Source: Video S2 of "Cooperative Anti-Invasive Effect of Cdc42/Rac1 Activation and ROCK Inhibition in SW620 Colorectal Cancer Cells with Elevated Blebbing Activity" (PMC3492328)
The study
The authors compare how well human colorectal cell lines invade Matrigel with the activity of RhoA, Rac1 and Cdc42 and of the RhoA effector kinase ROCK. They then treat some lines with PDGF, intended to raise Cdc42 and Rac1 activity, and/or Y27632, a chemical inhibitor of ROCK, and look at cell shape, cell-cell contacts and invasion.

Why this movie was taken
It is the treated half of a pair for HCT116, a colon carcinoma line; the other half is untreated. Cells had both PDGF (40 ng/ml) and Y27632 (10 µM) for 24 hours before filming. One panel, differential interference contrast, greyscale, no fluorescent marker, 37°C with CO2. The caption says one picture every 3 s for 20 min, but the file has only 101 frames, so the real interval per frame is uncertain. No clock or scale bar is visible in the frames seen.

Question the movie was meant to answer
What shape do treated HCT116 cells have, and how do their edges and their contacts with neighbours behave over time?

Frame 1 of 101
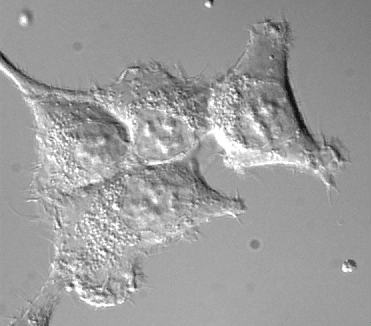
These HCT116 colon carcinoma cells sit as a small island of about four, with a spiky process of a further cell reaching the lower one from outside the field, each sending out protrusions while still holding on to its neighbours. In such epithelial cells, Rac1 generally drives branched actin into lamellipodia and ruffles, and Cdc42 favours filopodia. RhoA, through ROCK, activates myosin II, which pulls in edges, retracts tails and tensions cadherin-based junctions. PDGF is meant to push the first side and Y27632 blocks ROCK, so the movie asks how edges and contacts behave after 24 hours with that balance shifted.

The cells are already spread and angular, with tapering arms tipped by small ruffled, spiky ends, and fine filopodia-like spikes fringe much of the free margin. A long, thin process runs out past the corner of the leftmost cell; it continues inward as a raised band toward the middle cell, so either cell may own it. It could be an unretracted tail, as expected with weak ROCK, or an extending arm. The edges between arms curve inward, so some cortical tension probably remains. The left, middle and lower cells are closely apposed, whereas the right-hand cell meets the middle one along a shorter border beside an open cleft crossed by faint fibres, possibly filopodia or retraction fibres. Whether that cleft is opening or closing, and how much is due to treatment, one frame cannot say. Granules, probably vesicles and other organelles, crowd beside the nuclei.

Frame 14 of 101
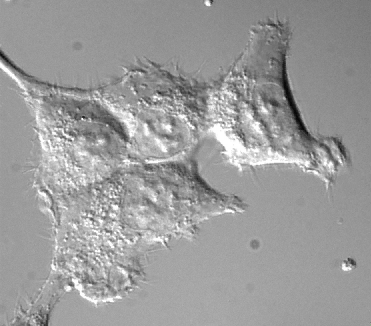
The cells are remodelling their edges in place: actin-rich ruffles and spikes turn over while the arms and cell bodies barely move. On the right-hand cell, the lower foot thickens into a lobed ruffle, and on the middle cell the folded rim of the free edge gives way to a row of sharp spikes. A new fold rises on the outer margin where the left and lower cells meet, appearing early in the interval beneath a fan of fine spikes and then thickening into a broad, looped ridge. This is probably Rac-type branched actin lifting the membrane, with filopodia-like bundles beside it, though DIC cannot show which GTPase is active.

The arm tips neither advance nor withdraw clearly, so protrusion is not yet becoming migration. The long process also persists without shortening, consistent with weak ROCK-driven retraction, but too brief a test to settle tail versus arm. The contacts hold and the cleft neither opens nor closes appreciably. The border between the left and lower cells looks fainter, but a small focus change could explain that.

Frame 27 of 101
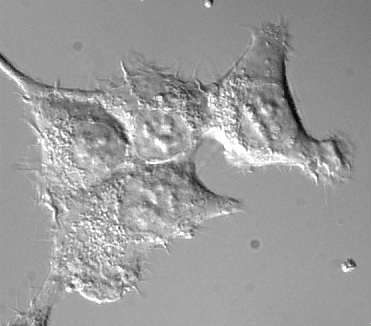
The cells keep recycling membrane at their edges, and individual protrusions now follow different courses. The right-hand cell's lower foot flattens from a compact, lobed ruffle into a broader, thin fan that gains slight ground, probably by branched actin polymerisation. The lower cell's arm instead loses its ruffled cap and tapers to a plain point while its tip stays almost in place, so ruffling there has subsided and the end remains anchored.

On the middle cell, one end of the spiky margin rises gradually into a tall, sharp fold with a thin, spike-ribbed veil beside it. Meanwhile the looped fold on the outer margin between the left and lower cells collapses into a narrow crease: that ruffle has folded back rather than become an advance.

The contacts hold, but the lower cell's edge beside the cleft begins to draw back smoothly, so the gap starts to widen while its fibres stay in place. Some contractility or loss of adhesion evidently persists despite ROCK inhibition. The left–lower border is distinct again as the left nucleus sharpens, so its earlier fading was probably focus, not loosening. Blocking ROCK has not visibly dissolved these contacts.

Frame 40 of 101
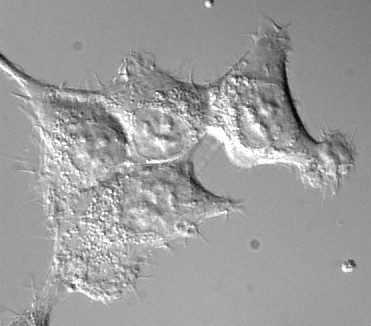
The cells are concentrating their ruffling into a few patches while much of the remaining margin quiets. On the middle cell, the tall fold and ribbed veil curl up step by step into a compact, looped ruffle at one end of the free edge, and that end now bulges outward beyond its earlier outline. The rest of the edge smooths and starts to sink where it nears the right-hand cell. Ruffles usually curl like this when branched actin pushes membrane that is poorly attached to the substrate, so whether the bulge is anchored beneath is unclear.

The right-hand cell is active at several sites. Its lower foot heaps up again into lobes, sends longer spikes from its lower side and gains more ground there. Its upper arm raises a thin, pointed veil late in the interval, and its edge beside the cleft rounds into a smooth, shallow bulge. The crease on the outer left–lower margin has flattened away.

The lower cell's cleft edge keeps drawing back slowly. The cleft's fibres, the cell borders and the long process all persist, so edges both advance and withdraw locally without separating neighbours or moving the cell bodies.

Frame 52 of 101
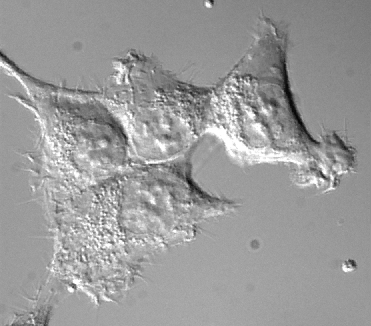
The cells are now visibly lopsided in their edge work: the middle cell pushes out at its ruffling end while the lower cell withdraws along the cleft. The looped ruffle on the middle cell compacts step by step into a taller, pleated stack leaning toward the left cell, and its outer margin moves further out. Fine straight ribs appear in the thin sheet behind it, possibly actin bundles or membrane folds. Slanted spikes fringe the rest of that edge, which had been quieting, so a low-activity stretch can restart.

On the right-hand cell, the long spikes under the lower foot give way to layered folds swept back toward the cell body, as when protrusions lift and are carried rearward by actin flow. The bulge beside the cleft gradually flattens, so it was a passing shape change, not a step toward closing the gap. The left cell sends out a short, forked spur beside the long process. The lower cell's small looped ruffle subsides, while its bottom rim becomes more jagged.

The cleft widens as the lower cell's edge retreats, and its fibres still span it. The borders and long process persist: with ROCK inhibited, these neighbours stay joined despite edges that both push and pull back.

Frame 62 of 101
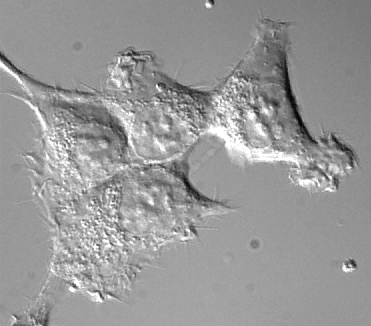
The middle cell broadens its pleated stack into a flat-topped, boxy fold whose outer rim gains a little more ground, and the ribs behind it fade. A round, refractile body stands out beneath the nearby free edge and persists. Such a body could be a macropinosome, formed when a ruffle closes over medium, as growth factors commonly induce in other cells. However, a similar granule already lay at this edge of the granular region before the boxy fold formed, and no closure is visible, so an existing organelle coming into better focus is the more likely reading.

The right-hand cell's upper arm trades its pointed tip for a blunt, square-ended fan, so that protrusion widens without advancing. On the outer left–lower margin, looped folds rise again where the crease had flattened. The left cell's short spur beside the long process smooths into a thin, curved thread.

The lower cell keeps withdrawing: its cleft edge draws back further and its arm thins. Within the widening cleft, the faint fibres become broader and patchier, perhaps thin membrane along them. They span the gap while the edge retreats, which fits retraction fibres or membrane tethers left between the cells. The neighbours stay joined.

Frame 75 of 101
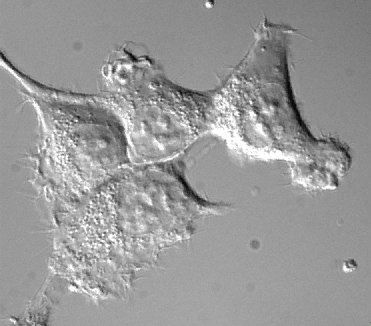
The middle cell is shaping its ruffle into rounded, cup-like folds. Within the boxy fold a ring sharpens about midway through the interval. By the end a smaller loop has formed beside it and a thin, domed veil rises above. Such cups can precede macropinosome closure, but no sealing is visible. The refractile body shifts a little toward this ruffle and back without a lasting change, so it is probably a mobile granule rather than newly enclosed fluid. Meanwhile the rest of this cell's free edge sinks inward into a smooth, dark-shaded curve near the right-hand cell, so the cell protrudes at one end while withdrawing at the other.

The right-hand cell's lower foot gathers from a spiky fan into a rounder knob with little loss of ground. Its upper arm folds up at one corner and extends a long spike from the other. The left cell largely loses the thin thread beside its long process. The lower cell's arm narrows and its cleft edge continues to draw back, so local retraction or detachment proceeds despite ROCK inhibition.

The cleft widens again with its fibres now beaded. The cell borders remain continuous, although the middle–right waist is narrowing as the free edge sinks.

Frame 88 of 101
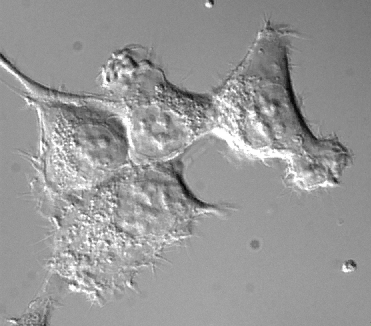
The middle cell breaks its cup-like ruffle into smaller folds, without visible sealing of a cup. The ring disappears early, leaving a tight cluster of short pleats, while the domed veil sinks to thin arcs and a smooth sheet with a crisp rim spreads beside it. The ruffling end nevertheless keeps the ground it has gained, so the pleats turn over on a protrusion that lasts. The refractile body dims late in the interval but can still be made out among the granules; nothing shows that it came from a cup, so fluid uptake remains unproven.

Near the left–middle border, fine ridges appear and sharpen into a curved fold over the left cell. This is probably one neighbour's membrane ruffling or overlapping the other, so the junctional region can remodel while the contact stays continuous.

The right-hand cell narrows its upper arm's square fan to a point bearing side spikes, while its lower foot changes from a rounded knob to a jagged fan with a looped fringe. The lower cell's cleft edge comes nearly to rest after its long withdrawal, and the middle cell's free edge sinks only slightly more. The long process and cleft fibres persist, and no neighbours separate.

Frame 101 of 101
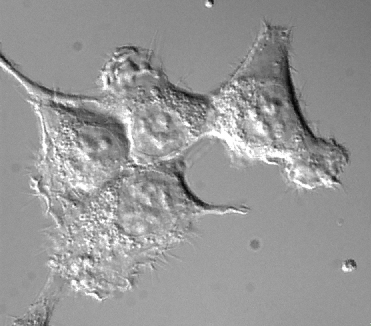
The cells end the film still remodelling their edges, and the lower cell now re-extends an arm that had narrowed earlier. From about midway through the interval, its frayed tip fills out into a slender finger that regains roughly its starting reach, probably as membrane and cytoplasm fill around pre-existing actin spikes. The body edge beside the cleft does not follow: its withdrawal has stopped, but the gap stays wide.

On the outer left–lower margin, a looped ruffle rises again and persists, so this site reactivates repeatedly. The right-hand cell's upper arm broadens from a point back to a square-ended fan, while the middle cell's pleats spread over its smooth sheet and long, fine spikes project beside them. The fold over the left cell near the left–middle border fades almost at once, whereas the border itself remains continuous.

The long process and fibre-crossed cleft also persist. Over this film, treated cells combine restless edges with continuous contacts and almost stationary bodies, yet some edges shift for good: the middle cell's ruffling end stands further out, while its opposite free edge and the lower cell's cleft edge stand further in. These frames alone cannot assign that to PDGF or ROCK inhibition.

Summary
These HCT116 cells pair restless edges with anchored bodies. Actin probably pushes up thin sheets and spikes, most of which fold back, while contacts hold the island together. A few edges nevertheless shift steadily and stay shifted. Timing is approximate: the film spans 20 min by the caption, or about 5 min if all 101 frames are 3 s apart.

The middle cell begins with ruffles and spikes along its free edge (frames 1–27), concentrates them into a pleated stack at one end (40–52), forms cup-like folds (62–75), then breaks these into small pleats (88–101). That end moves outward by roughly a third of a nuclear width, mostly in frames 27–75, and stays there, while the rest of the free edge sinks inward toward the right-hand neighbour. The right-hand cell's lower foot gains ground by about frame 52 and keeps much of it while alternating between knob and fan; its upper arm alternates between point and square end. The lower cell's cleft edge withdraws by about a third of a nuclear width (frames 14–88), then stops. Its arm narrows by frame 75, then re-extends a slender finger to about its original reach by 101.

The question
The movie describes shape and edges clearly: the cells are spread and angular, with tapering arms, a persistent long process, spiky margins and ruffles that change throughout. The contacts remain continuous and no neighbours separate. They are not static: the cleft widens, the waist joining the middle and right-hand cells narrows by about a fifth, and a brief fold overlaps the left–middle border around frames 86–89.

The untreated HCT116 movie tempers what can be credited to treatment. Its cells are also angular, with ruffled, spiky arm tips and continuous borders, so these features do not require PDGF or Y27632. Most of its margin between arms looks smoother, with ruffling confined mainly to tips and a few spots, which hints that treatment spreads edge activity. With one island each, focus drifting in the untreated film and an uncertain interval, that is only a hint. DIC shows neither junction proteins nor GTPase activity, and neither film measures invasion.

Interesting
1. The middle cell acts polarised: it protrudes at one ruffling end while its other free edge withdraws. The shift is clear, but whether the lobe adheres underneath is not. Paxillin or interference-reflection imaging would show adhesion, and a Rac1 sensor would test whether activity gathers at that end.

2. The lower cell's cleft edge draws back in a smooth, continuous curve despite Y27632. Residual ROCK, MLCK, MRCK or simple detachment could explain this. MRCK is attractive because it is a Cdc42 effector, so PDGF might even raise it. In breast cancer cells, Y27632 mainly reduced myosin light chain phosphorylation on stress fibres, whereas an MRCK inhibitor also blocked it at peripheral actin bundles [PMC4195943]. The retreat is certain; its cause is a guess. Phospho-myosin staining, an MRCK inhibitor and blebbistatin could separate these.

3. The cup-like folds could be attempts at macropinocytosis, but no sealing was seen, and a granule like the refractile body beside them was present before the cups. In macrophages with PI3K blocked, ruffles still curve and collide but fail to seal [PMC8355319], so cups alone do not show uptake. Fluorescent dextran, with and without EIPA, would test it.

4. Straight fibres span the cleft throughout and look patchy or beaded from about frame 62. Staying in place as the lower cell withdraws fits retraction fibres or membrane tethers; their identity remains a guess. Membrane and actin markers, E-cadherin labelling and laser cutting would show whether they connect cells or carry tension.

